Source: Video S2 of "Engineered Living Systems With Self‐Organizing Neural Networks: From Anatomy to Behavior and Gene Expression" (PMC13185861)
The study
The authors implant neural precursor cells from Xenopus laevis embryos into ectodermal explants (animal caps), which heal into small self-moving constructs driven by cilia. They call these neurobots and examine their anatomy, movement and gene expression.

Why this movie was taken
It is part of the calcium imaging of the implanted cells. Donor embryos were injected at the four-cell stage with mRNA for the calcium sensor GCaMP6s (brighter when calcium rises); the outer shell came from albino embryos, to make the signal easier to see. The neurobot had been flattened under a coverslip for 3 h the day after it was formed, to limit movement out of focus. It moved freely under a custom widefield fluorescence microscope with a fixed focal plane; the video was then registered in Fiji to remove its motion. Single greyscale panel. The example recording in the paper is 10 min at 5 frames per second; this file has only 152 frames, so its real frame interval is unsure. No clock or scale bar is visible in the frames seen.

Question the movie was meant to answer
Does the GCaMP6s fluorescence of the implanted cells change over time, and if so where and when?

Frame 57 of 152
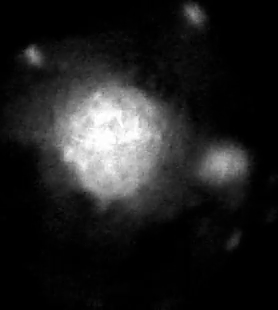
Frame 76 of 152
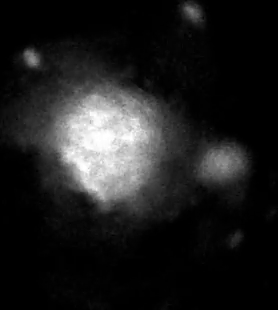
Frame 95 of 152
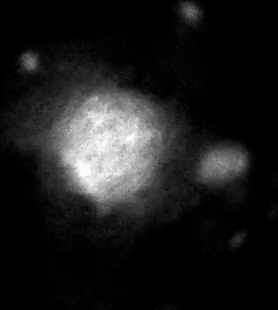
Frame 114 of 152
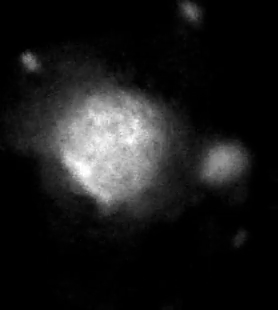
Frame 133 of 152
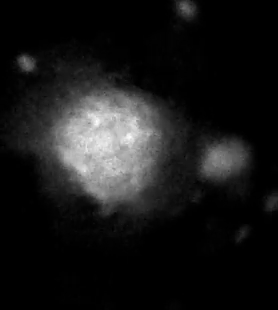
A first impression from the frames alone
A focal calcium event recruits much of the main implant within about a frame, then decays slowly. Seen: a flank patch brightens at 83, much of that half saturates by 84, the event peaks at 87 and is mostly gone by 95, while the satellite and far outlying spots barely change. This rise cannot be bleaching, and the flat satellite argues against lighting. Inference: many donor cells are coupled, by gap junctions, shared depolarisation or a diffusible signal. Only one such event occurs in 152 frames, so a rare threshold-crossing state is possible. The saturated area is bounded quite sharply on the satellite side, which may mark a limit of coupling; clipping and compression could also make that edge.

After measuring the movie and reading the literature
A slow calcium flash across one implant flank
Once in a ten-minute recording of one neurobot, one side of the implanted nerve-cell clump brightens strongly within about 4-8 seconds and fades over about half a minute to a minute; the flash is real, but the authors had already plotted it and marked it with an arrowhead.

The tests that would show cell-to-cell recruitment (blockers, a calcium-insensitive colour, single-cell resolution, a second animal) cannot be run here, and the one spread test that could be run did not support it. What follows is one event in one neurobot.

The first reader saw a patch on the implant's flank light up at frames 83-87 and fade. The pixels agree: the flank climbs from 170 to 224 counts between frames 82 and 84 and peaks at 87. About 27% of the main mass passes a z>3 test, against none in nine control windows; the same test also finds the satellite's flash at 138. Video S1, the same recording before registration, settles the main artefact. The animal turns about 135 degrees per frame, yet in eight of eight frames the patch keeps its place in the body. Focus elsewhere is not lost.

Several details need correcting. The event covers about a third of the mass. Its border is a gradient, and 21-40% of the patch is clipped at frames 84-87. One frame is about 4 s (120x speed), so the 'instant' rise takes 4-8 s, with about 14 s to the peak in the published 5 Hz trace. The core still holds 35-57% of its peak around frame 95, depending on movie and region. Smaller flank events occur near 21 and 147. One outlying spot flashes at frame 83, which the reader missed.

Seen: a local, tissue-fixed rise in sensor signal. Inferred: that it is calcium. Untested: how many cells, and by what link. I had read a late-growing arm as a sign of spread; after removing bleaching and clipped pixels it does not differ from tissue at the same distance, and one fixed shape explains 88% of the event. A few bright cells seen through blur remain a serious rival. In favour of more than one source, the authors' two ROIs there also fire separately. 'Threshold-crossing state' has no support beyond rarity.

The source paper already contains the event. Fig 4c marks the joint rise of two flank regions at about 322 s with an arrowhead; frame 83 is about 324 s, and three other landmarks match. The authors offer connectivity or chance. They give no area and do not plot the spot that flashes with it. That coincidence has P about 0.30 with all events and 0.03 with a favourable choice, and the spot ignored the smaller flank event at 147, so I do not claim it. I score it low.

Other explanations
1. One or a few very bright cells blurred by scatter, no recruitment: for, near-single-shape event (88%) and smooth fall with distance; against, the two blue ROIs have separate events elsewhere in Fig 4c. About 35-40%; blur surely makes much of the halo in any case.
2. Focus or tilt change: against, local rise, no focus loss elsewhere, continuous rotation of 129-137 deg per frame at 80-90. Not excludable without a second colour. About 4%.
3. Uneven lighting: against, body-fixed in 8 of 8 frames. About 1%.
4. Damage or death of flank cells: for, one large slow event with leftover brightness; against, smaller events before and after. About 5-10%, no test available.
5. Registration, splice or compression artefact: against, same event in S1 and in the Fig 4c traces. About 1%.

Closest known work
Nearest: PMC13185861 (opened), same recording and same event, plotted and arrowheaded, with connectivity or chance offered; left as new only the area estimate and the unplotted spot. PMC12988593 (opened, passages): GCaMP6s transients in Xenopus neural plate cells depend on VGluT1; same species and sensor, but counted cell by cell in the embryo. PMC9988258 (opened, passages): embryonic mouse retinal events, small non-propagating (within 160 x 160 um) and larger waves, reduced by gap-junction and nAChR block; similar kind, different tissue, with pharmacology. PMC11942550 (opened, passages): GCaMP6s bursts in single Xenopus multiciliated cells; here only donor cells carry the sensor by design. PMC6739638 (search abstract only): synchronous transients in human organoid-derived networks.

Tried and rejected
Lab-fixed lighting. Splice or repeat: no break in frame differences at 83-95. Late-growing arm as evidence of recruitment: looked convincing in a check (7 to 28 counts, second component 14.5%), withdrawn after detrending and removing clipped pixels. Clipping as sole cause of the edge: unclipped rings also fall off gradually. Wave speed: half-rise spans 2-3 frames of 4 s, not measurable. Movement change at onset: rotation step 129-137 deg around it; a later rise to 140-160 deg at about frames 92-112 is n=1. Coincidence statistic: depends on which events are counted.

